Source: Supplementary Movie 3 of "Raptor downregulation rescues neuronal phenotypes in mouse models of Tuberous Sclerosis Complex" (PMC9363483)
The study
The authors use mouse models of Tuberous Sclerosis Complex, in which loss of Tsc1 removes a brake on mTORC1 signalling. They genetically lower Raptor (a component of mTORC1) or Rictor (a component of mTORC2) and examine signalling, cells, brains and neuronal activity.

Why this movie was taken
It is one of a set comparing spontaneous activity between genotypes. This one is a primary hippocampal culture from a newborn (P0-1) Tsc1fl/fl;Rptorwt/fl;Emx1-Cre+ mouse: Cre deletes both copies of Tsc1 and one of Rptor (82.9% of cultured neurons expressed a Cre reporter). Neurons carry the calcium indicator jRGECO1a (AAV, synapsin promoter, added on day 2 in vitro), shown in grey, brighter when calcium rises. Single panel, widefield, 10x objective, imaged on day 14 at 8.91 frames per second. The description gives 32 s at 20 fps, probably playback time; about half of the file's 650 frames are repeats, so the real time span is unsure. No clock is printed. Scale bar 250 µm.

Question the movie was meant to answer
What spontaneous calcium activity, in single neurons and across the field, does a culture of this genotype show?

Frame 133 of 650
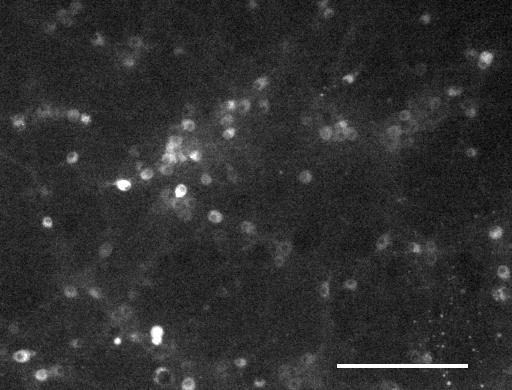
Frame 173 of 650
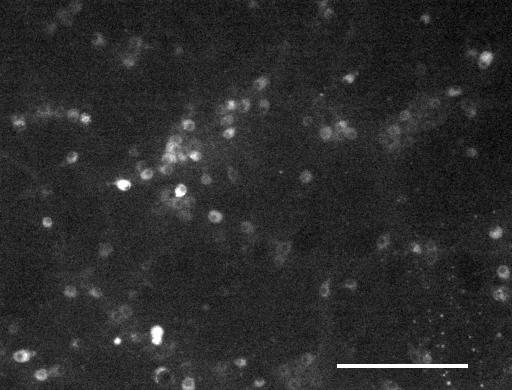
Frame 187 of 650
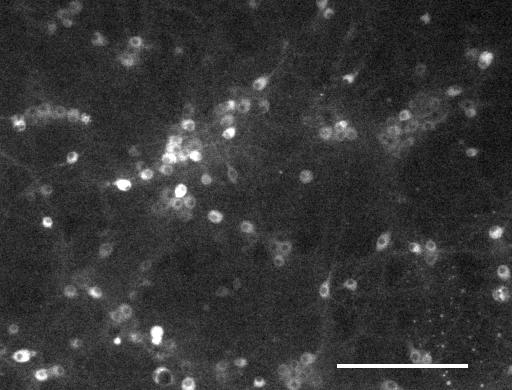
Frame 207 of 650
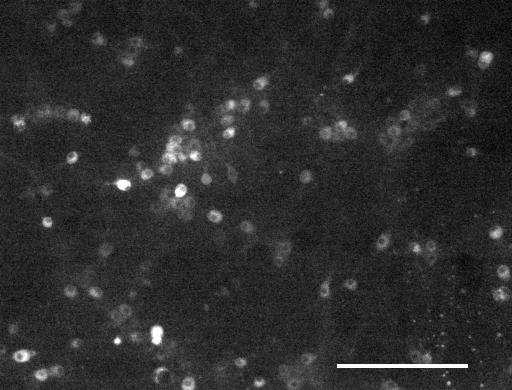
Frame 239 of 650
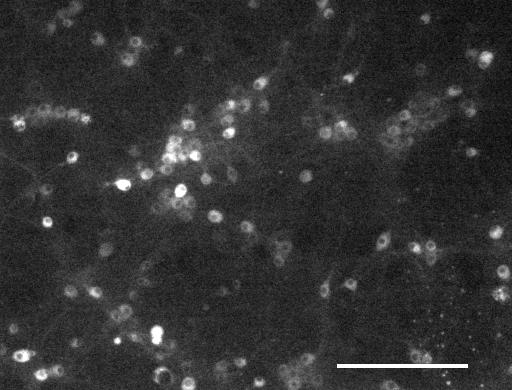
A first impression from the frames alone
Collective events that light processes but leave almost all somata silent. Three events (near 132, 320 and 599) raise process calcium across distant clusters to about an eighth to a fifth of the first burst, while fewer than one soma in ten responds clearly. The seventh event is partly decoupled too: processes reach nearly three fifths of the first burst, but typical somatic rises reach only about a third of a strong burst. These could be synchronous subthreshold input with NMDA-receptor calcium entry, axonal firing by a small active subset, or single spikes that thin processes report better because of their membrane-to-volume ratio. If input is synchronous but output fails, the limit on network activity lies at spike recruitment, a plausible point for mTORC1 signalling to act; that last step is a guess.

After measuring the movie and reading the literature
Small network events show weakly in cell bodies
In one cultured network, all six of its smaller collective calcium events brightened the mesh of nerve fibres proportionally more than the cell bodies, but only one left the cell bodies nearly silent; the slow fading of earlier bursts had hidden responses in another.

The culture fires field-wide calcium bursts of very different sizes. The first reader saw three small events that lit the haze of processes while somata stayed dark. What causes this cannot be tested here: no voltage, drug or compartment marker exists. What can be tested is whether the somata are really silent.

The movie has whole-field brightness steps, and two apparent events (479, 561) are only such steps. The three small events are real: their soma-free maps repeat the strong-burst pattern and a quiet window does not. A plain before/after measurement reproduces the claim, with 6, 3 and 1 of 89 somata responding.

That measurement is biased. Somata lose calcium signal more slowly than haze, so a small event after a large one rides on a falling somatic baseline. Matched to the same delay after other bursts, the event at 319 has clear somatic signal, 0.16 against haze 0.22-0.27, and 71% of 63 brighter somata respond. Event 131 is weak but not silent. Only 597, one of three, has pooled somata within the range of nine sham onsets while haze lies far above it; even so, 19% of cells exceed noise and linear extrapolation gives a somatic signal. The reader's seventh event is only mildly decoupled (0.63 against 0.54).

A smaller gap survives in 6 of 6 smaller events of this movie, with or without local-haze subtraction. Elsewhere it holds in 13 of 22 events (11 unsubtracted), never reversed significantly, and includes wild type (3 of 4). Five of the six gaps here exceed all 22 elsewhere, but one field cannot separate genotype from culture, and as a ratio most overlap with wild type.

I read small events as partial bursts: fewer cells or spikes, better reported by thin processes. Uneven participation and responders shared in five of seven event pairs support this; the two pairs with 131 that share none, and 597, do not. Indicator nonlinearity, axonal firing and subthreshold input remain open.

The paper measures somata only. It shows weak and partly attended events and excludes transients on raised baselines from amplitude analysis. Collective spiking read from neuropil, with faster decay than soma, is known in striatum, and broad burst sizes in hippocampal cultures.

Verdict: partly confirmed; the silence is largely overstated, the residual gap is modest and of a known kind. Patch recording during small events would decide.

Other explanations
1. Synchronous subthreshold input with NMDA-receptor entry (about 12%). For: 597 (1 of 3) has haze well above sham and soma at null. Against: 319 and 131 have somatic signals. Needs patch recording or NMDA block; cannot be run here.

2. Axonal firing by a small subset, including saturated, out-of-focus or off-field cells (about 15% as main cause; overlaps the best explanation). For: shared responders in 5 of 7 pairs; the brightest somata are saturated and unscored. Against: at about 1.9 um per pixel axon and dendrite cannot be told apart.

3. Indicator nonlinearity (haze compressed in strong bursts, or somata supralinear; about 8% alone). Would give the same graded curve. Against as sole cause: larger gaps here than at similar haze sizes elsewhere; but cultures differ in signal level, so not excluded.

4. Glare from in-focus somata: cannot alone give a haze ratio above the soma ratio. Out-of-focus cells not excluded.

5. Brightness offset: excluded for 131, 319, 597 (structured maps); explains 479 and 561.

6. Over-subtraction of local haze: explains part; 6 of 6 remain without subtraction here, 11 rather than 13 of 22 elsewhere.

7. An mTORC1 limit on recruitment: untested. Gap is largest in this genotype but also present in WT; one field cannot separate genotype from culture.

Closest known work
Nearest, opened: PMC6338468. Neuropil of striatal cholinergic neurons reads out collective spiking through back-propagating spikes, and decays faster than soma. Same: collective process signal distinct from single somata. Differs: striatum, GCaMP6s, in vivo and slice; there synchronous thalamic input did not give dendritic transients.

PMC6664352 (opened): review of what soma, axon and dendrite calcium report. Gives the mechanisms, not the case.

PMC1857824 (opened): broad burst sizes in hippocampal cultures, large bursts need NMDA receptors. Electrodes, no compartments.

PMC8167095, PMC9433803, PMC6974354: abstract openings only, not opened.

Left as new: only the measured process-soma gap in small events of these cultures. My one search on Tsc cultures returned no such comparison; that is a limited search.

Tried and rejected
- Raw before/after amplitudes: biased by slow somatic decay.
- Linear extrapolation: soma 0.19, 0.26, 0.11 at 131, 319, 597, nearly closing the gap at 319 (haze 0.27). It goes against my reading of 597. Not preferred because it gives negative amplitudes in Movie 2.
- Kernel fits in Movie 2 leave residuals of 2.3 and 1.7, so its ratios are approximate.
- In soma/haze ratio rather than absolute gap, Movie 3 overlaps WT (e.g. 99 at 0.57, WT 609 at 0.58); only 131 and 597 are clearly lower.
- A check failed on a syntax error; a check is the repaired run.
- No genotype test: too few movies.

